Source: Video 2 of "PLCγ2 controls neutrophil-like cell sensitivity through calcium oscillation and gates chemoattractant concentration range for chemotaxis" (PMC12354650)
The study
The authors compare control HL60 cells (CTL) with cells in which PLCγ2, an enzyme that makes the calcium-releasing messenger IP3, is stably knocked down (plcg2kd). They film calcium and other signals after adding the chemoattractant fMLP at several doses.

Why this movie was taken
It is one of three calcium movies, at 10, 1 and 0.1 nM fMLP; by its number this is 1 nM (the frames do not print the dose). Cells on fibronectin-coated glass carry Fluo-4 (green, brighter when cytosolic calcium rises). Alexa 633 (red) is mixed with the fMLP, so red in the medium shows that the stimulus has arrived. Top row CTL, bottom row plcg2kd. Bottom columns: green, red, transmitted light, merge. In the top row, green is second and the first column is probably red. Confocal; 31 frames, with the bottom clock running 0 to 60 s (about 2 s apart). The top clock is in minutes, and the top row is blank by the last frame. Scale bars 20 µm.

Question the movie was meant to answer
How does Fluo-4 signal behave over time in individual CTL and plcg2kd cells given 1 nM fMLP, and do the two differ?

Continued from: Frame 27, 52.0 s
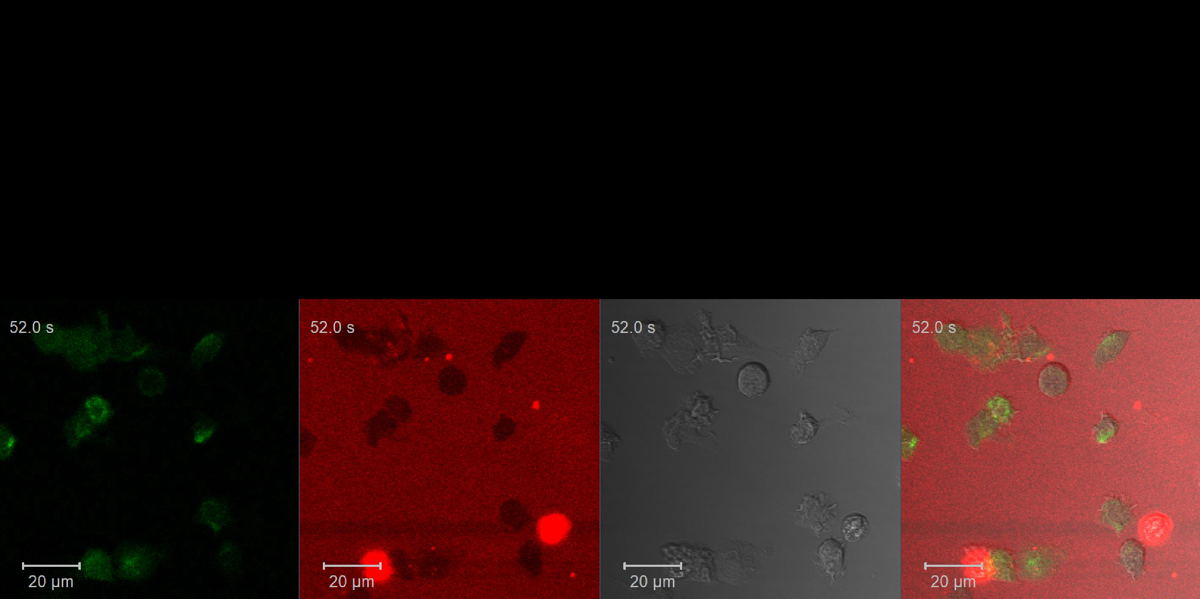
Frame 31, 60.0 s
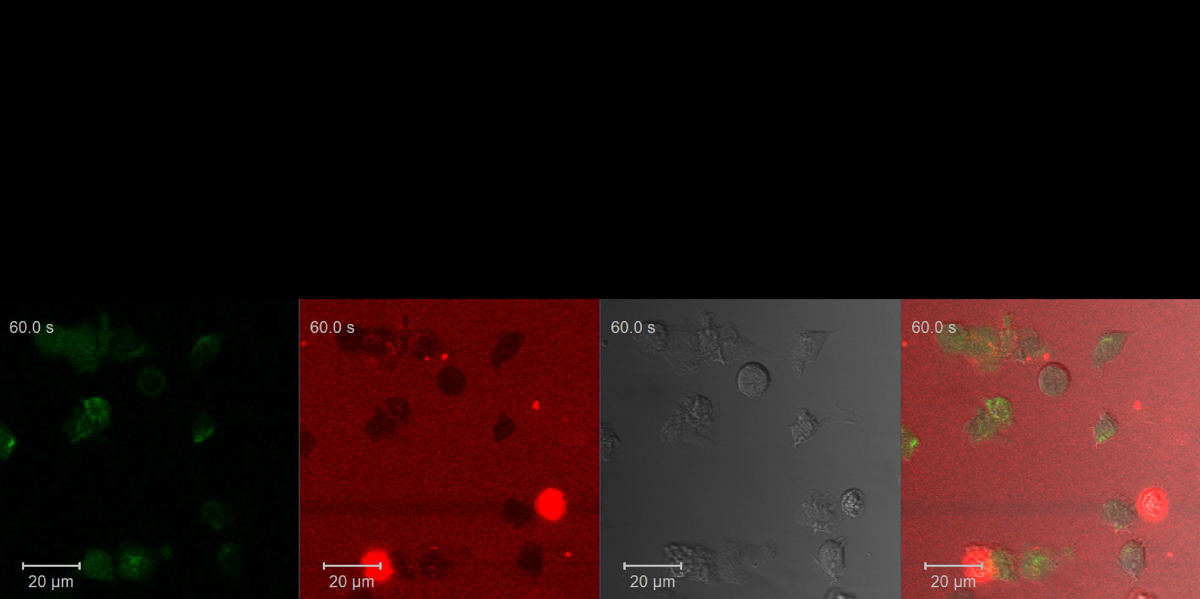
The plcg2kd cells end the recording about 58 s after fMLP arrived without a second calcium transient. The round cell is at or slightly below the Fluo-4 level it had before the stimulus, so it has cleared its early rise fully, apart from any bleaching or focus change. The upper pair cell and the edge cell fade slightly but still sit about three times above their starting level. The small tailed cell's edge patch keeps fading without recruiting the rest of the cell, and Fluo-4 in the central pair changes pattern rather than brightening overall.

These cells are still motile. The tailed cell is angular and spiky, and the central pair reshapes while still excluding Alexa 633. Actin remodelling therefore probably continues after calcium has fallen, whether driven by adhesion or fMLP. The dye-filled cell keeps drifting passively.

PLCβ, perhaps with residual PLCγ2, probably made enough IP3 for the one prompt response. What this recording cannot settle is the dose, since the same clip serves the 10 nM movie. Receptor number, store filling and dye loading also remain untested here, in one small field.

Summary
FMLP receptors act through Gi and PLC enzymes to make IP3, which opens ER calcium channels. CTL cells met the stimulus by 0.067 min, and about nine had flared by 0.266 min while their neighbours stayed near baseline. Most flares faded between 0.333 and 0.866 min, as pumps probably overtook release and entry. Another cell rose at about 0.6 min, and one early responder fired again roughly 50 s after fMLP arrived. This spread suggests that, at low dose, each cell crosses an IP3 threshold at its own time.

The plcg2kd cells met fMLP at about 2 s, and the flow swept most of a crowded field away, so only adherent survivors were followed. Nearly all of these brightened together between 2 and 4 s, reaching roughly four to ten times their own dim baselines. The round cell peaked near 10 s and was close to its starting level by about 34 s. Others stayed high for longer, and none clearly fired again. A downward focus shift near 42 s explains most later changes.

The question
CTL cells give strong, transient, unsynchronised calcium flares, at least four to seven times baseline, with some cells silent. Surviving plcg2kd cells also give a transient whole-cell rise of similar fold size, but dimmer on screen, near-synchronous and mostly slower to fade. The dimness follows a dimmer baseline and cannot be read as a weaker response.

This movie therefore does not show that PLCγ2 knockdown abolishes the response. The comparison also has a deeper problem: the plcg2kd row is the same recording, frame for frame, as the bottom row of the 10 nM movie. Its dose could be either, and its timing and look resemble that movie's CTL row more than the CTL row here. In that row, eight of twelve tracked cells had risen by 4 s and two more by 6 s. About a dozen knockdown cells remain, and their near-black baseline makes fold-changes approximate. There is no vehicle control, and shear can itself raise calcium in HL60 cells on P-selectin (PMC5260098). In the 0.1 nM movie, though, plcg2kd cells swept by a similar addition mostly stayed dim, so flow alone is an unlikely cause.

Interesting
First, plcg2kd cells respond promptly and in step. PLCβ or residual PLCγ2 may suffice if the dose was 10 nM; if it was 1 nM, knockdown cells are at least as responsive as CTL. Confidence is high that they respond, low on why. Repeating both lines side by side at confirmed doses, with a ratiometric sensor, vehicle control and PLCγ2 re-expression, would decide.

Second, one CTL cell fires twice, about 44 s apart, from the same position. That suggests oscillating IP3-receptor release rather than one discharge of stores. Confidence is high for the repeat, low for the mechanism. Longer recordings with and without external calcium would show whether refilling by entry sets the interval.

Third, plcg2kd cells differ in how long calcium lasts: the round cell clears by about 34 s, while one pair cell and one edge cell stay high to the end. Sustained entry or focus could explain this. Volumetric imaging with store-operated entry blocked would separate them.

The loss of plcg2kd cells during addition is weak evidence for poor adhesion. CTL cells in the 10 nM movie are swept away just as heavily, and PLCγ2-knockout human macrophages attach normally to fibronectin, though they spread poorly (PMC8494732).

